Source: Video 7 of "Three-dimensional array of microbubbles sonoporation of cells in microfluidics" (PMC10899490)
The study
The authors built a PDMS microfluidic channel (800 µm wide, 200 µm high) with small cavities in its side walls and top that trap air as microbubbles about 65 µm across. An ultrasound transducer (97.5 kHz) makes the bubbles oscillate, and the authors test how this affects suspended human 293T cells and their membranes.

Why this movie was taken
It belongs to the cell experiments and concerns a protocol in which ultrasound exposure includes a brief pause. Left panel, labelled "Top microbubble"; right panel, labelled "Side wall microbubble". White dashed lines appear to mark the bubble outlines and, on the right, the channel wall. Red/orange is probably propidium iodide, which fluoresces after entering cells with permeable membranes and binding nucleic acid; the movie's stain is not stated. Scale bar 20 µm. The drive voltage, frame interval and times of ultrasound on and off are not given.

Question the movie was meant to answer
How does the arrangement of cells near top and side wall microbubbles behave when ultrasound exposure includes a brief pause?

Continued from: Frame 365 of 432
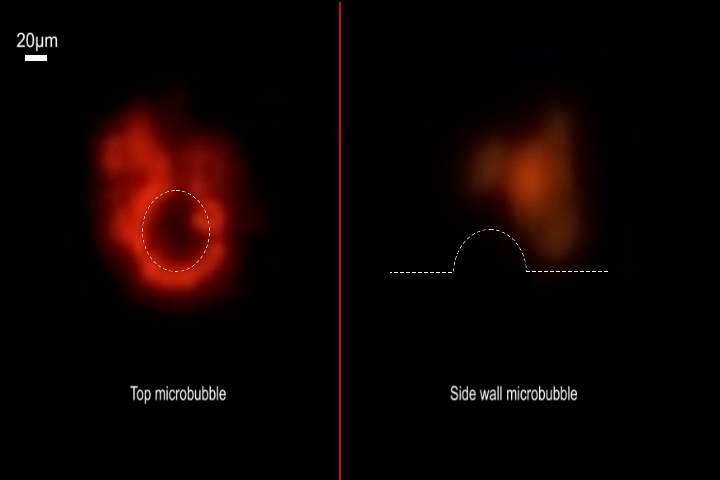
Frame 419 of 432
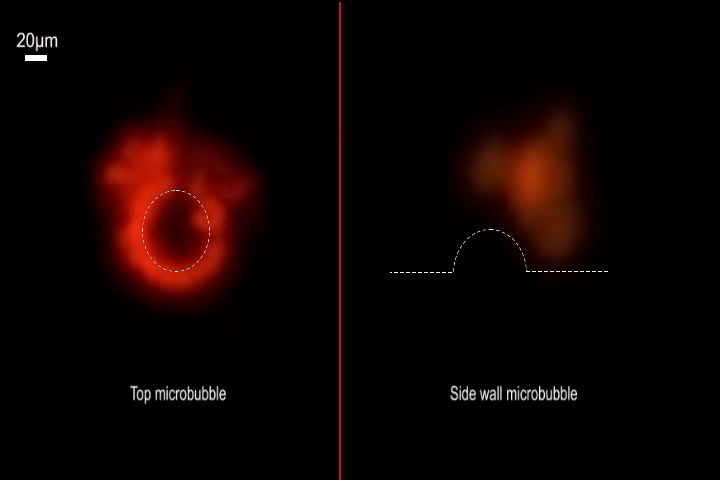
The top bubble holds its crowd while its outer cells rock and repack, so attraction near the rim and unsteady streaming farther out probably both persist. The main mass first draws in, its outer end finishing about 12 µm closer to the bubble. Midway it briefly opens into two bright clumps on a narrowed neck, then closes into a broad heap. A small spot also stands off the neighbouring flank and is gone by the next view, probably gathered back in or out of focus. The fainter limb opposite spreads, tightens and ends splayed outward with separate cells visible, still joined to the collar. The ring stays closed except for a small notch beside the projecting cell, which keeps its place.

The side wall clump is almost motionless about 9 µm from the wall, keeping its core, dim lobe and tail. It does not lift when the top bubble's cells briefly sharpen midway, so that sharpening is probably a local rearrangement or focus change, not another shared drop in driving. Continuous driving, with the clump pressed into a stable position, fits this interval best.

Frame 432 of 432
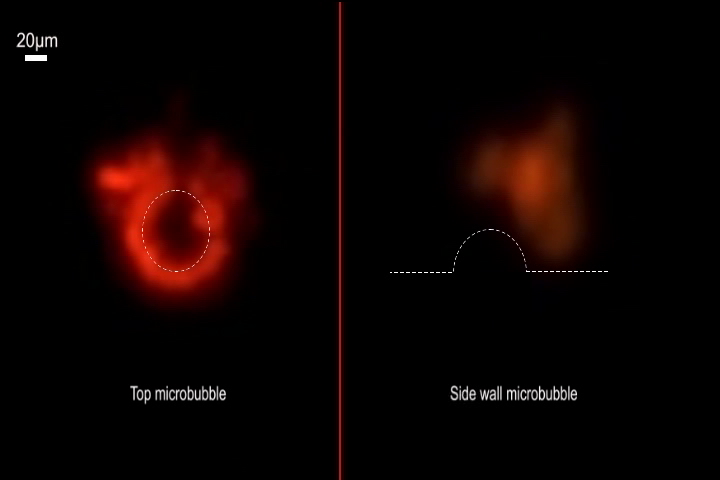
The top bubble's outer cells are still being rearranged around a held ring, so unsteady streaming is probably still acting as the movie ends. The main mass first rises into a narrower, smoother lump, then curls counterclockwise into an arch, and finally gathers into a bright outer knot, probably several cells stacked together or turned into focus rather than new dye entry. The gap beside it reopens as the fainter limb breaks into short fingers, its cells still joined to the collar. The ring and the projecting cell keep their places.

The side wall clump stays essentially motionless about 9 µm from the wall, extending its long quiet spell.

Across the movie, both bubbles kept their cells. Three times the two panels changed together and changed back: top cells became resolved as the side wall clump lifted off the wall, then blurred again as it returned. These are probably pauses or drops in driving, between about frames 221–256, 286–307 and 340–360. Cells stayed gathered through each, so acoustic force alone probably does not hold them, though some flow persisted and no label confirms the drive state.

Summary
Oscillating bubbles attract suspended cells by secondary radiation force and stir them by microstreaming (PMC6724477). Stained 293T cells were already crowded at both bubbles in frame 1. By frame 33 the top bubble had captured a separate clump about 28 µm across, which stalled about 70 µm off the rim before jumping in. From then on an inner ring largely kept its place, while outer cells rocked, fanned and repacked, too irregularly for one steady circulation.

The side wall cells tumbled as one clump between about frames 49 and 84, then lay still against the wall until frame 216. Three times afterward both panels changed together: between about frames 221–256, 286–307 and 340–360. Each time the top bubble's blurred outer cells became individually resolved, while the side wall clump lifted, its lower edge going from 8–10 µm to 15–20 µm off the wall. At 257, 308 and 361–365 both changes reversed. The second and third reversals returned the clump almost exactly to its earlier form. Neither crowd dispersed by frame 432. Each recorded view is repeated for three or four frames and the real interval is unknown, so no speeds can be given.

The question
Largely, by inference. Those three intervals are probably pauses or drops in driving: lifting off the wall fits lost attraction, resolved cells fit slower motion, and both reverse at once. After frame 262 the panels' changes coincide far more than chance alignment gives. During these intervals the side wall clump stood off but stayed whole. Top cells slid along the ring, drifted beneath the bubble, or strayed as far as about 75 µm from the rim. On return they were gathered into much the same collar and limbs.

The caption says a brief pause lets cells mix more evenly. Cells did change places, but the signal around the top bubble was not clearly more even afterward: its variation with direction was about 46% of the mean before, 42–49% later. Single cells cannot be followed well enough to measure mixing. No label gives the drive state, and outer cells kept moving in the second and third intervals, so reduced driving or another shared disturbance remains possible.

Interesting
Cells stayed together when attraction seemed to fail, whereas in a related device about 98% of trapped cells left when the drive was cut (PMC6724477). Here adhesion between crowded cells, sticky DNA from damaged cells, or a pause too short for escape could explain it. Calcium chelation or DNase, with timed pauses of increasing length, would separate these. I am moderately sure of the retention, not of its cause.

One cell projecting over the top bubble's edge stayed within about 7 µm of its place throughout, while its neighbours shifted. It may adhere to the PDMS or the bubble's contact line. Its persistence is fairly certain, the cause is not. Coating the PDMS against adhesion would test this.

The clump captured by frame 33 was already stained before it reached the collar. If the dye is propidium iodide, those cells were probably permeable beforehand, through death or earlier sonication, so signal at the bubble need not report poration there. Adding a viability dye before sonication and PI afterwards, with an unsonicated control, would test this.

